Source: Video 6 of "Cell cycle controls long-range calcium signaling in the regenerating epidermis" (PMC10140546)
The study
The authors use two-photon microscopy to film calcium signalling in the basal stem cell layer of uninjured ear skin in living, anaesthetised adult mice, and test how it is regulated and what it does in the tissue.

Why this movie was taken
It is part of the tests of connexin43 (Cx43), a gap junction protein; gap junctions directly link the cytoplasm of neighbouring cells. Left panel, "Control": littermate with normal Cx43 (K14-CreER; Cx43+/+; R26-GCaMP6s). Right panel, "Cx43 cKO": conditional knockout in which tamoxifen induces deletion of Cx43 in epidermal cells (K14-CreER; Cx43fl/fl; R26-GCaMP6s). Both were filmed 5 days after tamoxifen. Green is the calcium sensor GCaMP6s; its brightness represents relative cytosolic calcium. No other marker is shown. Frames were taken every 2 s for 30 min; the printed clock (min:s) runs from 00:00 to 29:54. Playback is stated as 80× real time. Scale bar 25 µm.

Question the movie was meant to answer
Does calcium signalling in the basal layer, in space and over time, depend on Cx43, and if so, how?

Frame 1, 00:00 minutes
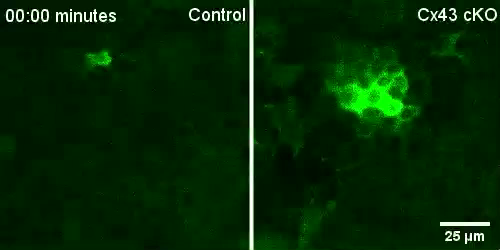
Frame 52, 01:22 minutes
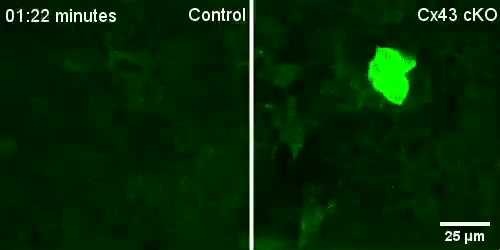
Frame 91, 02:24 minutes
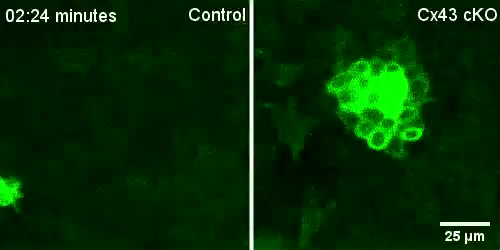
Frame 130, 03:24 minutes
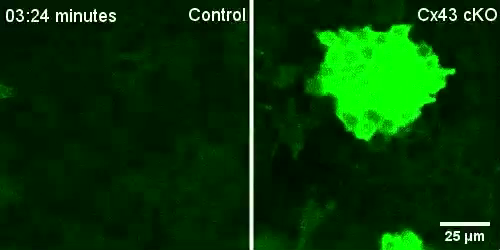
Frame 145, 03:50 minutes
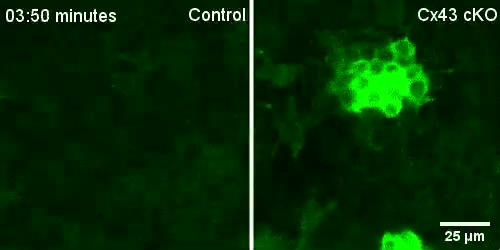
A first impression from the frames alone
The same rim cell is among the last to clear calcium after several separate surges. Seen in the aligned close-ups: one bright spot at nearly the same position remains while its surroundings have dimmed at 00:50, 04:16 and 12:56-13:38. The same place is also still bright at 07:40. It lies at the margin, so it breaks the general pattern of rim first, core last. It is not in the patch that starts the 01:22 surge, so it is a slow finisher and not the starter there. Established: recovery depends on IP3 production, ER release and pump activity. Inference: this cell, or a tight junction of cells, may have a heritable or state-dependent recovery signature (more receptors, higher GCaMP6s, lower SERCA activity, or a cell-cycle state) that overrides its position in the wave. The notes describe uneven recovery but not that the same cell repeats it.

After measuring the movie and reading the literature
Same spot clears calcium late, but isn't unique
In one skin patch lacking connexin43, a thin bright sliver between two cells is among the late spots in three of four calcium surges, but it sits inside the late-clearing core, fades at an ordinary rate and is not the only repeating late spot, so a special cell is neither shown nor excluded.

The test that would decide this, separating cell identity from position and firing history with true cell outlines on unsaturated data, cannot be run on this clipped movie. What follows is one spot in one patch over four surges.

The spot is real. The panel moves less than 0.3 pixel. A local maximum returns within about 3 pixels at frames 33, 161 and 167, and is visible at 487-505. It is at or above the 89th percentile for late clearing in 3 of 4 surges and at the 80th in the fourth; the first surge has only 19 usable samples.

Three parts of the description change. It is a crescent about 3 x 7 µm between two dark nuclei, not a resolved cell. In the two largest surges it lies about 15 µm inside the footprint, at the left border of the late-clearing core, so it does not break the rim-first pattern. And it is not unique: a larger patch on the right is at the 97th percentile in both large surges and outlasts it in the last.

The proposed slow recovery is not seen: the spot's decay constant is between the 47th and 73rd percentile in 4 of 4 surges. It switches off late rather than fading slowly. Lateness follows edge distance in 3 of 3 surges tested, and earlier re-firing in the two large ones but not at 07:34. In that surge the roughly 50 s lead of the left flank disappears; the flank even clears about 6 s later, though that is only two kept frames and vanishes at a higher threshold.

Several measurements favour a lasting cell difference. The edge-corrected delay is positive in 3 of 3 surges, though extreme in only one (98th, 83rd, 77th percentile). Corrected clearance maps correlate positively in 6 of 6 surge pairs, and same-place maps in this panel agree at 0.52 against 0.03 for mismatched places. Cell order is shared between the two large surges (rho 0.55, n=27), but other pairs are small or inconsistent. In wild-type Video 1 the agreement is weak, 0.12 against 0.02 over 174 pairs. Shared anatomy or firing history could produce all of these.

The paper reports that knockout clusters are restricted, repeat and last longer (Fig 4), and plots duration by cell-cycle state (Fig S4E). I found no clearance-order analysis. Distinct decay and response states are known in cultured cells.

I put the border of a re-lit core at about 60% and a stable late switch-off at 28%. A signature that overrides position is not supported; a smaller stable component is not excluded.

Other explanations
(a) Stable cell-specific late switch-off. For: everything listed as 'against' above. Patch-level clearance, corrected for edge and centre distance, correlates positively in 6 of 6 surge pairs (0.27-0.74). Cell-level order: B-D rho 0.55, n=27 (0.27, p=0.09 edge-corrected; 0.54, p=0.0005 with quadratic position added); C-D 0.51, p=0.047, n=12 with the same added terms. The nucleus-seeded cell at (97,94), whose area touches the crescent, has the largest edge-corrected delay in B (1 of 27) and C (1 of 12), but ranks 3 of 6 in A and 14 of 35 in D. Against: remaining cell-level pairs with A or C are null or inconsistent (B-C 0.13 p=0.34; A pairs n=5-6); the spot is extreme after edge correction in only 1 of 3; the left-flank gap vanishes in C. P values ignore spatial dependence. About 28%.
(b) Slow pump or low SERCA. For: late at fixed threshold; decay constants correlate between B and D across cells (0.65, n=25; 0.51 p=0.004 edge-corrected; 0.24 p=0.11 with position) and C-D 0.95 (n=9, with position only; uncorrected -0.10). Against: B-C is negative after correction (-0.74, -0.62; n=8) and the spot's own decay is ordinary in 4 of 4. About 4%.
(c) Brightness, saturation or out-of-plane cytoplasm alone. For: clipped peaks, nucleus-free sliver, resting value at the 72nd percentile. Against: lateness survives normalisation; the left-flank gap of about 50 s would need roughly sevenfold amplitude at tau about 25 s (my calculation). About 8% alone; may contribute.
(d) Drift, splicing, static autofluorescence: excluded.

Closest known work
Nearest: PMC10140546 (opened; source), same tissue, repeated cKO clusters, per-cell spike duration and its link to cell-cycle state; left as new is only whether clearance order is partly conserved between surges in one patch. PMC4387530 (opened, passages): urothelial cells differ in transient shape and decay, depending on distance from a wound; the passages read do not compare one cell over repeated waves. PMC5199124 (opened, passages): pre-existing cell states explain ATP-evoked calcium differences; cultured cells. PMC8601605 (opened, passages): wing-disc model with fixed high-PLC initiator cells; initiation, not clearance. PMC5317010 and PMC4980486: search abstracts only.

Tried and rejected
Slow-pump reading (spot decay ordinary). Drift, static fluorescence. Resting brightness as the whole answer. Nucleus-seeded segmentation: the crescent fell between seeds and A had only 6 scorable cells. First scan of other movies used overlapping windows with tied maps, replaced by non-overlapping windows and a mismatched-place comparison. Surge centre in C from a check is not used: its map included a later separate event at about (105,140). 'Centred further left' in C rests on the images. Files V3 and V4 show each other's labels. Not run: a spatially constrained null for the rank correlations, and a joint model of position, history and identity.

